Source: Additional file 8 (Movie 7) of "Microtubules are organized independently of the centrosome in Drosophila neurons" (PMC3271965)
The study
The authors ask whether the centrosome has a role in organizing microtubules in Drosophila neurons in living animals. They look at centriole position, the nucleation protein γ-tubulin and growing microtubules, and they disturb centrioles with DSas-4 mutations or a laser.

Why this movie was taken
It is the control axon recording for comparison with DSas-4 mutants; no centriole has been disturbed. A living, unwounded larva was mounted under a coverslip and filmed on a confocal microscope. EB1-GFP, which binds the growing plus ends of microtubules, is expressed in neurons with one copy of the 109(2)80 Gal4 driver. Moving spots of it are called comets; their direction towards or away from the cell body is used to read microtubule orientation. Single panel, apparently inverted grey scale (darker means more EB1-GFP). The labels mark the cell body and axon, taken to be those of the class I sensory neuron ddaE; other cells in view are not named. The printed clock runs from 0 to 238 s, roughly 1.7 s per frame. Scale bar 10 µm.

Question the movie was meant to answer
In which direction, if any, do EB1-GFP comets move along the axon of a control neuron?

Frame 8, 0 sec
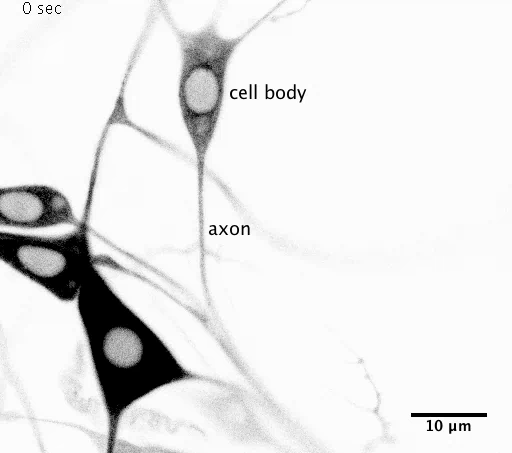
The labelled cell, taken to be the class I sensory neuron ddaE, is polarised: several dendrites leave one end of its cell body, and a single thin axon leaves the other and joins a bundle with neighbouring axons on the way to the central nervous system. Microtubules in these processes support the cell and serve as tracks for motor proteins, so their orientation helps determine where cargo goes. EB1 binds the cap of a growing microtubule and leaves as the lattice behind it matures, so a moving comet marks a plus end adding tubulin. In other work on Drosophila neurons, axonal plus ends mostly point away from the cell body, whereas dendritic ones mostly point toward it. The recording asks which way they grow here with centrioles intact, as the reference for DSas-4 mutants.

The neuron looks healthy, with a smooth, unbroken axon and no beading. EB1-GFP fills the cytoplasm and is lower in the nucleus, so much of it is probably a soluble pool against which comets must stand out. I cannot pick out a definite comet in the axon, and one frame cannot give direction. Neighbouring neurons carry far more EB1-GFP, and the most strongly labelled cell body is too saturated to show comets.

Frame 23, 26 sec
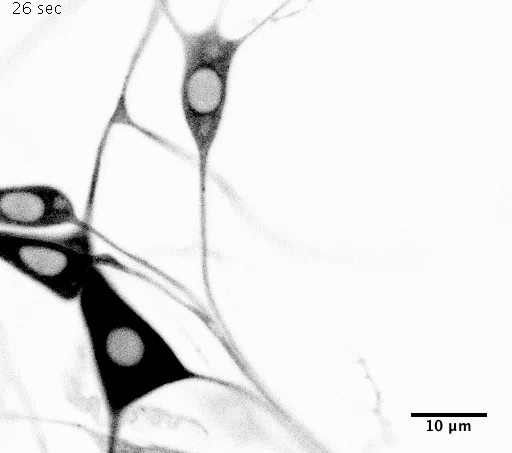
The ddaE axon is growing microtubules whose plus ends point away from the cell body. Two EB1-GFP comets can be followed along it. One is about 5.5 µm from the start of the axon at 3 s and reaches about 7 µm by 17 s, roughly 0.1 µm/s. A second appears behind it, moving from about 4.4 µm at 21 s to 5.2 µm at 26 s, nearer 0.16 µm/s. The axon hardly moves along its length meanwhile, so the comets report tubulin being added at outward-pointing ends. I see no comet going the other way.

A third comet lies outside ddaE, in a very faint, fine process beside the most strongly labelled neuron. It appears at about 10 s and advances about 1.7 µm toward the axon bundle by 26 s, around 0.1 µm/s. Its cell body is not identifiable, so outward or inward cannot be assigned there.

The ddaE cell itself stays intact. The axons sharpen at 26 s because focus shifts, not because EB1 increases.

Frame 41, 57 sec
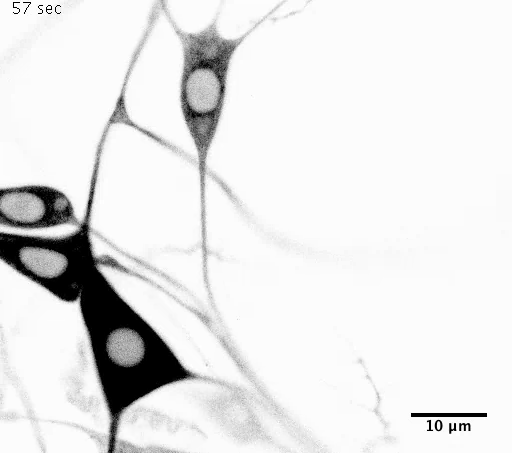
The ddaE axon keeps adding tubulin at plus ends that point away from the cell body, while one of its dendrites grows a microtubule the opposite way. In the axon, the rear comet moves from about 5.2 µm at 26 s to 6.1 µm by 31 s. The comet ahead of it sharpens and runs from about 7.5 to 10.7 µm between 29 and 56 s, roughly 0.12 µm/s. They are two separate plus ends, about 3 µm apart near 30 s. In the thin dendrite on the clustered neurons' side of ddaE, a comet moves about 3 µm toward the cell body from 36 s, also near 0.12 µm/s. Outward axonal and inward dendritic plus ends are the arrangement known from other work on these neurons (PMC7394546).

The comet in the fine process beside the most strongly labelled neuron keeps going, a further 2 µm toward the bundle by 57 s at about 0.07 µm/s.

Neighbouring axons fade while a process crossing ddaE's axon sharpens, which fits a focus shift rather than EB1 redistribution.

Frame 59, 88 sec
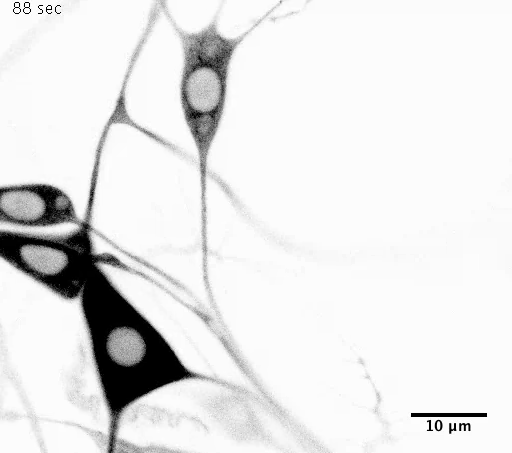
The ddaE axon goes on growing microtubules outward. The leading comet fades about 11.5 µm along near 66 s, and another takes over behind it, near 6 µm at 78 to 80 s and close to 8 µm by 88 s. From 80 s an EB1-GFP comet also moves inward along ddaE's dendrite on the side away from the clustered neurons, about 0.7 µm by 88 s. In the cell body, dark specks shift beside the dendrite side of the nucleus at 83 to 88 s; they may be growing ends there, though I cannot trace them across the crowded cytoplasm. The comet in the fine process beside the most strongly labelled neuron runs on to that process's far end by about 75 s.

The interval also shows how the neurons are layered. At 78 s the plane briefly shifts, probably because the larva moved: ddaE's axon and cell body fade while the neighbour's long process and the fine branched process crossing the axon sharpen, and this reverses by 83 s. These crossing processes, probably dendrites, therefore lie at a different depth from the axons. A stationary spot where they cross ddaE's axon need not be a comet.

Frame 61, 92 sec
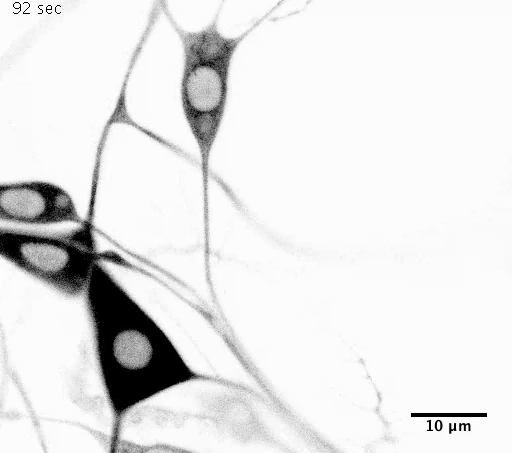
The larva probably makes a small body-wall movement here, which shifts the neurons passively while microtubules keep growing. Between 90 and 92 s the most strongly labelled neuron moves almost 1 µm toward the axon bundle, its nucleus travelling with its outline, while ddaE's axon shifts sideways by only about 0.3 µm. The neuron beside it blurs along its lower edge, so the tissue has also tilted or changed depth. Movement this abrupt is far too fast for cell migration, and muscle contraction is the likely cause. The axons stay continuous, as expected for flexible processes.

The comet in ddaE's axon is still there, about 8 µm from the cell body and barely farther out than at 88 s. The tissue shift, near 0.5 µm/s, is several times faster than comet growth, so a comet must be judged by its distance along its own axon. In the cell body, a short EB1-GFP streak appears by 92 s at the nucleus's edge on the dendrite side, probably a plus end growing over or under the nucleus. The paler rounded area nearby persists and is probably an organelle excluding EB1-GFP.

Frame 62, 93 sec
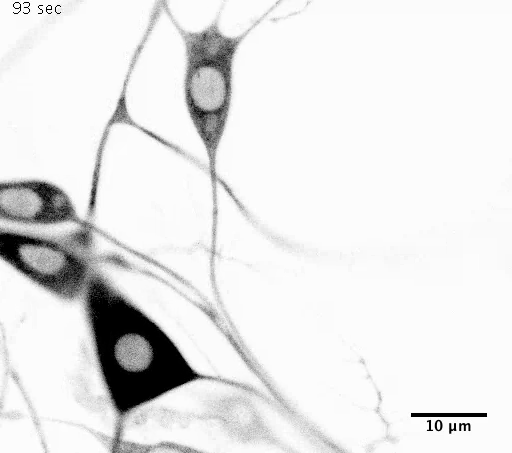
The body-wall movement continues and shears the tissue: deeper neurons slide passively beneath structures that stay put. Between 92 and 93 s, ddaE's nucleus shifts about 0.5 µm and its proximal axon more than 1 µm sideways, away from the clustered neurons. The fine branched process crossing that axon and the distant fine dendrite-like branches barely move. This supports the earlier reading that these processes lie in another layer, probably held near the epidermis, while muscle contraction below probably drags the cell bodies and axons. The axon flexes without breaking, as a slack, microtubule-supported process can. The most strongly labelled neuron's upper end blurs where it meets its neighbours, so that end has changed depth; it has not retracted or lost EB1-GFP.

The comet in ddaE's axon rides with this sideways shift and is about 0.3 µm farther along the axon, compatible with continued outward growth but too small a step to prove it alone. The EB1-GFP streak over ddaE's nucleus has moved with the nucleus and now stands clear of its edge.

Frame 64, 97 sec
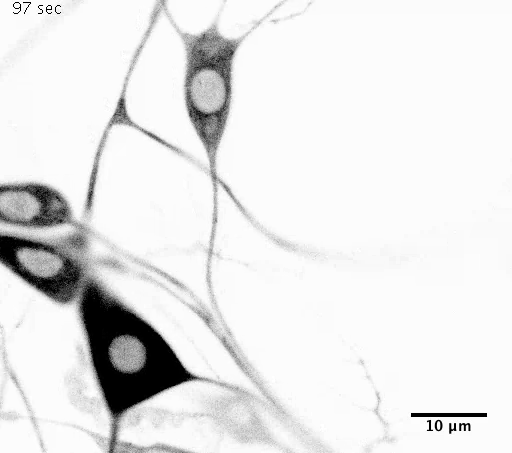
Microtubules keep growing toward and along ddaE's axon while the body wall starts to swing back. The comet in the axon advances from about 8.4 to 9.5 µm between 93 and 97 s. The EB1-GFP streak crosses about 0.8 µm of the nucleus, from the dendrite side toward the axon side, relative to the nucleus itself. That is about 0.2 µm/s and probably marks a plus end passing over or under the nucleus.

ddaE's proximal axon bows about 0.6 µm farther from the clustered neurons until about 95 s, then returns by a similar amount; near the bundle it moves back about 0.7 µm. The most strongly labelled neuron slides about 0.8 µm sideways, nucleus and outline together, but does not return fully: its nucleus still lies about 1 µm from where it was before the contraction. The distant fine branches stay put. That pattern fits muscle relaxation and incomplete elastic recoil of tissue tethered at different depths. The lower edge of the neuron beside the most strongly labelled one sharpens as neighbouring axons fade near their cell bodies, so the tissue is also tilting and those axons have not lost EB1-GFP.

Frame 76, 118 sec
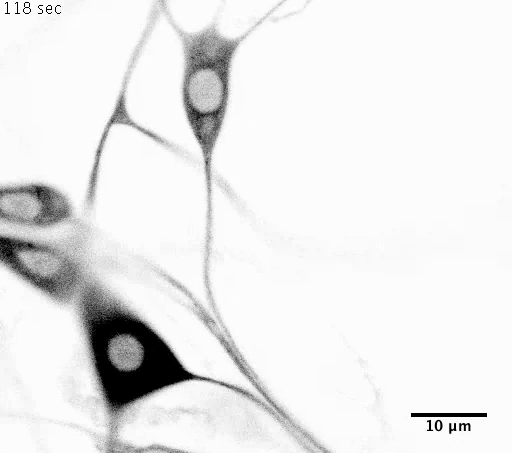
DdaE's axon now carries two outward-growing plus ends as the body-wall movement subsides. The older comet moves from about 9.5 µm at 97 s to 11.3 µm at 114 s, where it is compact and clear, and about 12 µm by 118 s, approaching the fine branched process. A new one leaves the cell body at about 111 s and is about 1.6 µm along the axon by 118 s. Over the same time the comet in ddaE's dendrite on the far side from the clustered neurons continues inward until about 108 s, and the streak crossing the nucleus toward the axon side fades after about 99 s. Axonal and dendritic plus ends are thus growing in opposite directions in one cell.

ddaE's proximal axon meanwhile settles back about 0.8 µm toward the clustered neurons. Between 114 and 118 s the tissue changes depth again, probably from another small larval movement. The most strongly labelled neuron's axon sharpens all the way into the bundle, while its opposite process, the clustered neurons and the distant fine branches blur together. This simultaneous change reflects a new optical plane, not lost EB1-GFP.

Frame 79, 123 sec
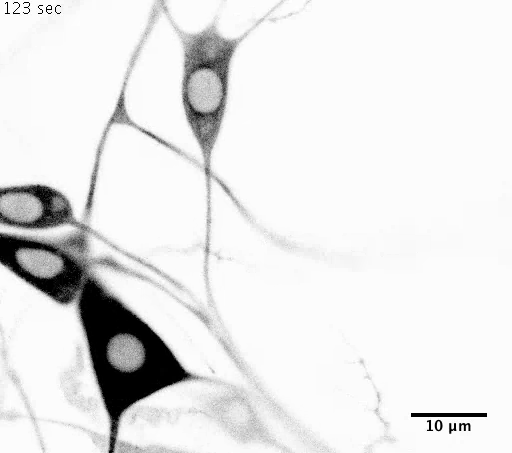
Plus ends keep growing outward in ddaE's axon while the larval body wall probably relaxes back, returning the dendrite level to focus. The leading comet goes from about 12 µm to the fine-process crossing, a little over 13 µm, by 123 s, where overlap makes it hard to separate. The younger comet runs from about 1.6 to 2.9 µm, near 0.2 µm/s. A comet also enters view in ddaE's dendrite on the clustered neurons' side and starts toward the cell body. In the fine process beside the most strongly labelled neuron, a spot at 120 s moves nearly 1 µm toward the axon bundle by 123 s, so it is probably a second plus end growing the same way as the one seen earlier.

Most of the focus change falls between 120 and 121 s: the clustered neurons, both crossing processes and the distant fine branches sharpen, while the shared bundle and the most strongly labelled neuron's axon fade. The cell bodies barely shift sideways, so the motion is mainly in depth. The clustered neurons' axons sharpen near their origins as the bundle blurs, so axons probably start near cell-body level and descend to the bundle.

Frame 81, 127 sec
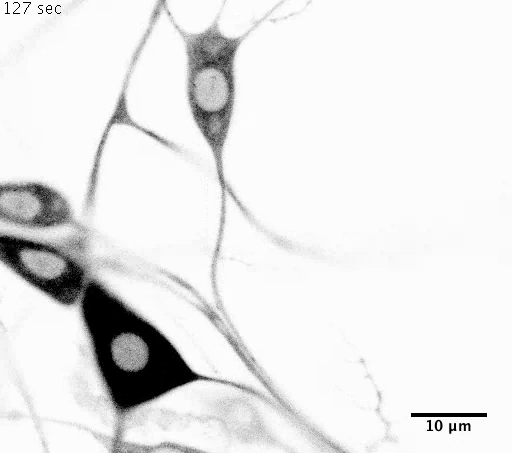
Another small body-wall contraction probably pulls the axon bundle back into focus and bends ddaE's axon, while microtubules go on growing. The axon begins to shift by 125 s, but most of the movement comes by 127 s: ddaE's nucleus moves nearly 1 µm away from the clustered neurons, and its proximal axon bows about 2 µm the same way without breaking. The distant fine branches and the branch point of the crossing process stay put, so ddaE's axon slides along that process; the two are evidently not fixed together where they cross.

The bundle and the most strongly labelled neuron's axon sharpen while the clustered neurons' proximal axons blur. This reverses the 120 to 123 s change and supports axons descending from cell-body level into the bundle.

In ddaE's dendrite on the clustered neurons' side, a comet keeps moving toward the cell body at about 0.15 µm/s. The younger axonal comet is now passing the crossing process, which is itself sliding along the axon, so its step here cannot be measured cleanly. The spot in the fine process slows near that process's end, then fades with the depth change.

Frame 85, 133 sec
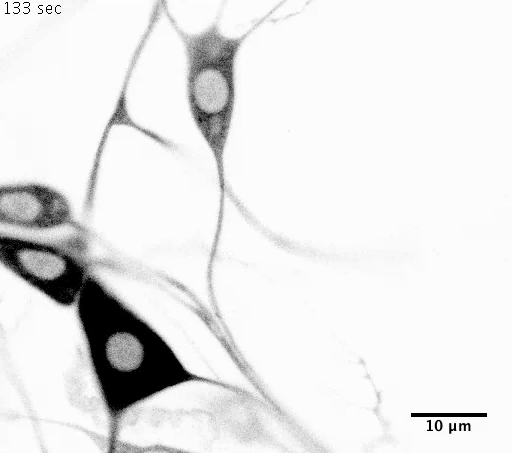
The body wall recoils after the last contraction, and ddaE's axon swings back in sections. Between 128 and 130 s the most strongly labelled neuron slides about 0.7 µm away from the axon bundle, nucleus and outline together, and the distal part of ddaE's axon already returns toward the clustered neurons. Its proximal part instead bows farther, peaking near 130 s at about 2.7 µm from its position at 123 s, and only then swings back almost 1 µm by 133 s. ddaE's nucleus follows the proximal axon by a few tenths of a micrometre, while the crossing process's branch point holds still. The strongly labelled neuron slips against its immediate neighbour, which suggests that its cell body is not rigidly attached there. By 133 s the distant fine branches and the far bundle are fainter, probably because the tissue has tilted slightly.

Microtubule growth continues through the bending. In ddaE's dendrite on the clustered neurons' side, a comet advances another 0.8 µm or so toward the cell body. In the axon, the younger comet emerges beyond the crossing process, nearly 5 µm along by 133 s, so its plus end is still growing outward.

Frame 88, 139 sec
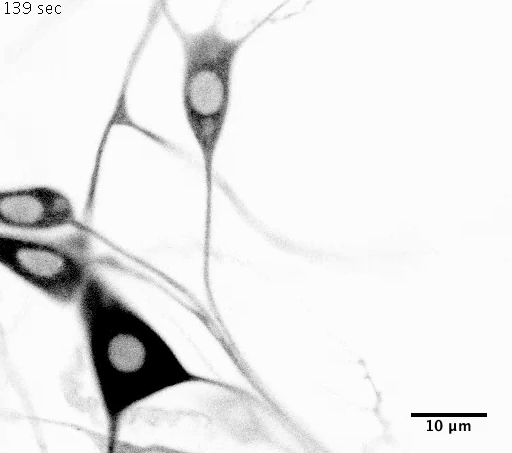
The body wall probably finishes recoiling, letting ddaE's axon straighten while its microtubules keep growing in their two directions. The axonal comet moves from about 4.8 to 5.5 µm from the cell body between 133 and 139 s, though bending makes short steps uncertain. In the dendrite on the clustered neurons' side, the comet continues about 0.8 µm inward, now within 2 µm of the cell body. Between 133 and 137 s, ddaE's nucleus moves about 0.6 µm toward the clustered neurons and its proximal axon swings about 1.5 to 2 µm the same way, then nearly stops. The crossing process's branch point stays put, so the axon again slides along it, consistent with two processes not fixed together.

Between 137 and 139 s the tissue mainly changes depth or tilt. The clustered neurons' two axons sharpen almost from their origins to the bundle, while the most strongly labelled neuron's upper end blurs. The bundle and that neuron's axon stay visible, so axons need not descend steeply; the apparent layering partly depends on tilt. A darker patch near the start of the lower axon appears only with this refocusing and may be a bend.

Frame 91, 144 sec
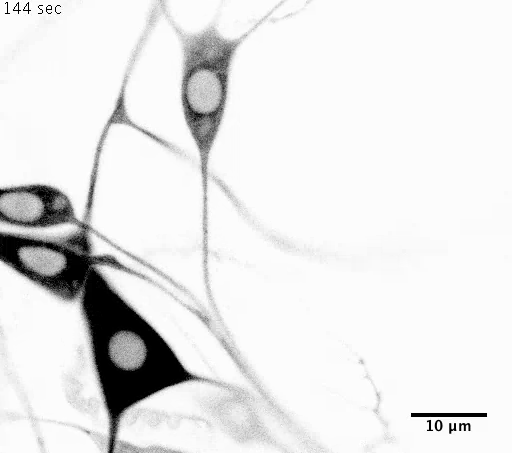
The larval body wall probably makes one more small movement, and the tissue tilts enough to show how the clustered neurons fit together. ddaE's axon drifts about 0.5 µm toward them by 142 s, its nucleus slightly less. Between 142 and 144 s, the most strongly labelled neuron's upper end and its neighbour's lower edge sharpen abruptly, with a thin cleft between two separate cells. That fits the earlier slip between them. The far bundle fades, so this is refocusing, not new EB1-GFP.

The long branched process that crosses ddaE's axon can now be traced to the clustered cell bodies, probably as a dendrite of one of them, though overlap could mislead. The patch at the start of the lower axon stays put and resolves into a thickened, kinked stretch, favouring a bend or swelling over a comet.

ddaE's axon shows an EB1-GFP spot about 6.4 µm along at 142 to 144 s, where the earlier outward comet should be by now, and another near 10.8 µm that has only just become clear. In the dendrite on the clustered neurons' side, the inward comet is about 1 µm from the cell body.

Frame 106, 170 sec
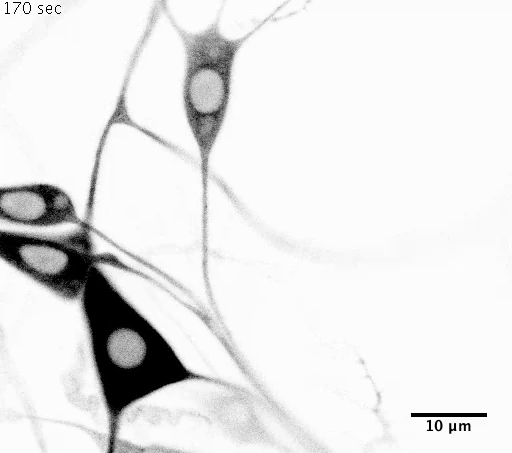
With the tissue nearly still, two EB1-GFP comets run outward along ddaE's axon, showing plus ends pointing away from the cell body. One goes from about 11 µm at 144 s past the fine-process crossing near 160 s to 15 µm by 170 s. The other appears about 4 µm along at 148 s and reaches 7.3 µm by 170 s. Both average close to 0.17 µm/s, and ddaE's cell body sways only about 0.4 µm, so the tissue cannot account for them. The dendrite on the side away from the clustered neurons is more mixed: a faint spot creeps outward from 144 to about 167 s, while from 160 s a clearer comet moves inward. In other work about a tenth of ddaE dendritic comets grow outward (PMC7067398).

A brief depth shift at 153 s, probably a small larval movement, sharpens both crossing processes and the distant fine branches while the axons fade, and reverses by 158 s. In that plane the long branched process darkens down to the junction of the lower clustered neuron and the most strongly labelled one, strengthening the case that it is a dendrite of one of them. The thickened start of the lower axon persists throughout, so a stable swelling or bend is far likelier than a comet.

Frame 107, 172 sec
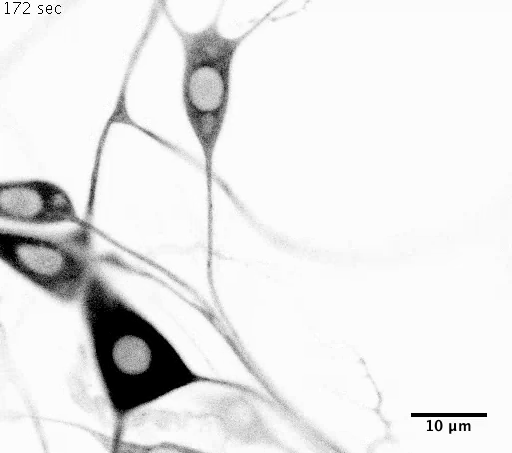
The larval body wall probably contracts again, pulling the neurons apart passively within about 2 s. The most strongly labelled neuron slides roughly 1 µm toward the axon bundle, nucleus and outline together, while the lower clustered nucleus moves about 0.6 µm the opposite way. Their nuclei end up about 1.5 µm farther apart, strengthening the evidence that these cell bodies are not rigidly joined. The pale gap between them partly reflects defocus of their facing ends, so it is not a measure of true separation.

ddaE's nucleus barely moves, but its axon swings about 0.6 µm away from the clustered neurons while the crossing process's branch point stays put. The bundle and the distant fine branches sharpen together, so tissue tilt matters here and a simple split into axon and dendrite layers is too neat.

Both comets that were growing outward in ddaE's axon survive the jolt, one about 7.5 µm along and the other about 15 µm. They sit where their earlier progress predicts, though this single step during movement adds little evidence of direction by itself.

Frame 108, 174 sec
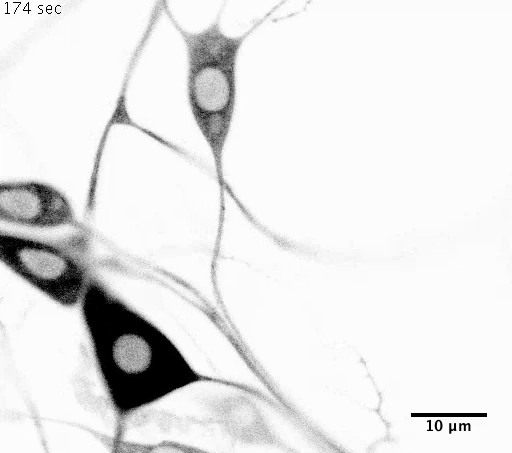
The body wall probably keeps moving, and ddaE now responds: its nucleus shifts about 0.7 µm away from the clustered neurons while its proximal axon bows about 1.5 µm the same way. The distal bend moves roughly half as far and the crossing process's branch point stays put, so the axon slides about 2 µm along that process, consistent with the two being unattached. The lower clustered nucleus meanwhile returns about 0.6 µm toward the most strongly labelled neuron, whose nucleus barely moves. Their facing ends sharpen and the pale gap narrows, while the clustered neurons' axons blur near their origins, so tissue tilt accounts for much of this.

The two EB1-GFP comets in ddaE's axon, between 7 and 8 µm and beyond 15 µm along it, each step about 0.3 µm outward. Stretch could contribute in so short a time, but the step matches the rate both had before the contraction, so they are best read as plus ends still growing away from the cell body.

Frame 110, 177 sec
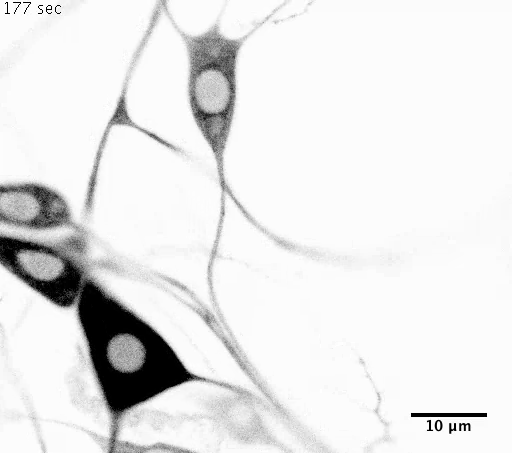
The body wall probably recoils from the contraction that began near 170 s, carrying the neurons back passively, mostly after 175 s. The most strongly labelled neuron slides about 0.7 µm away from the axon bundle, nucleus and outline together. The lower clustered nucleus moves only half as far, so the two nuclei end roughly 0.5 µm closer, with a thin cleft still between the cells. The bundle and ddaE's distal bend swing back at least 0.5 µm, whereas ddaE's proximal axon bows slightly farther until 175 s and only then starts to return. The axon therefore flexes in sections, with each stretch apparently following different surrounding tissue.

The proximal comet in ddaE's axon moves from about 7.7 to 8.4 µm along the axon between 174 and 177 s, roughly 0.2 µm/s. It advances both while the proximal axon is bowing and as it starts back, so bending alone is a poor explanation; it fits a plus end growing outward through the movement. The farther comet is also slightly ahead, near 16 µm.

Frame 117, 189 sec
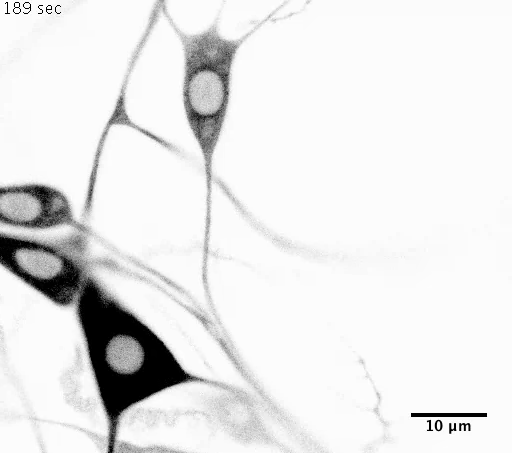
DdaE's axon straightens as the body wall relaxes, and its plus ends keep growing away from the cell body. The comet near 8.4 µm at 177 s can be followed to about 11 µm by 189 s. From about 179 s a second, slower one separates behind it and reaches just over 9 µm. The distal comet moves from about 16 to beyond 17 µm. The comets advance at about 0.1 to 0.2 µm/s while the axon returns sideways, so outward growth, not unbending, explains them. Nothing comparable moves inward in the axon, whereas a comet in ddaE's dendrite on the side away from the clustered neurons continues toward the cell body at about 0.08 µm/s.

The recoil is gradual: by 189 s ddaE's nucleus has returned about 0.8 µm and its proximal axon nearly 2 µm, while the crossing process's branch point stays put. The clustered neurons' axons sharpen near their origins, and one can be traced to the upper cell; tissue tilt explains this better than added EB1-GFP.

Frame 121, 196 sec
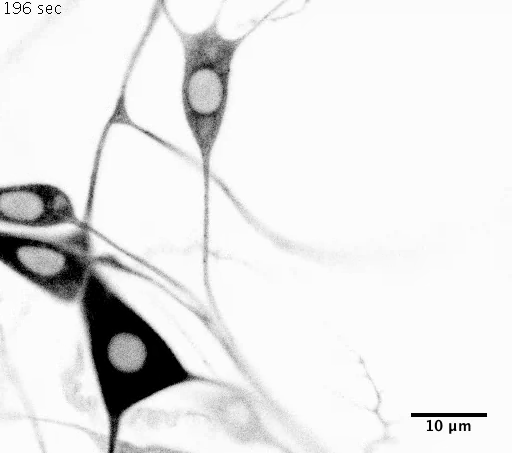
Several plus ends are growing outward in ddaE's axon at once while the body wall settles. The comet near 11 µm edges on to about 11.5 µm, the slower one behind it reaches nearly 10 µm and fades, and the most distant moves to almost 18 µm. Two more become visible by 195 s, about 6 and 14.5 µm along. The axon is nearly straight and shifts sideways only about 0.3 µm, so these are not effects of bending.

The settling is slow, and the clustered neurons tilt gradually back into focus. The most strongly labelled neuron and the lower clustered nucleus drift only about 0.4 to 0.6 µm, while the crossing process's branch point stays put. By 196 s the upper clustered cell's axon is sharp from its origin, and the long branched process runs past it to the paler corner of the lower clustered neuron. That favours this neuron as the process's source, probably a dendrite, although overlap with the strongly labelled neuron's tip remains possible. The thickened start of the lower axon sharpens in the same place as before, which supports a stable bend or swelling and not a comet.

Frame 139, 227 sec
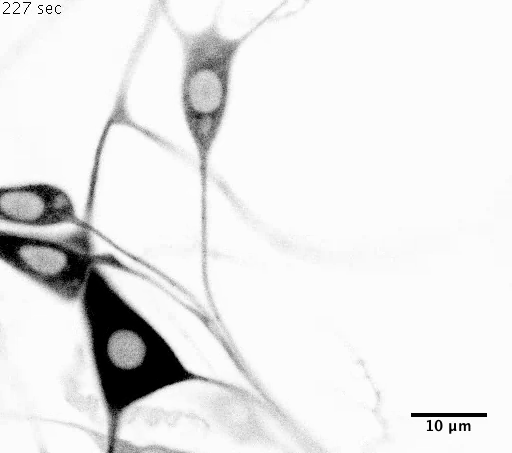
DdaE's axon goes on growing microtubules outward while the neurons settle. With the axon almost still, one comet moves from about 6.3 to 8.5 µm between 196 and 226 s, slowly at 0.08 µm/s. Another goes from about 15 to 16 µm by 208 s, and a compact one moves from 9.1 µm at 217 s to 10 µm by 224 s. A faint spot leaves the cell body at about 221 s. None moves toward the cell body. Different speeds at the same time suggest separate plus ends growing at their own rates, not one shared drift.

The gradual tilt links the lower axon to its likely cell. From about 207 s its thickened start joins the lower clustered neuron's corner more continuously, so this neuron is probably its source. The thickening keeps its place for 31 s, again arguing against a comet. By 227 s the bundle and the strongly labelled neuron's axon sharpen while the long branched process's far arm and the distant branches fade, reflecting depth rather than EB1-GFP loss. In ddaE, a pale oval on the axon side of the nucleus becomes clearer, probably an organelle excluding EB1-GFP.

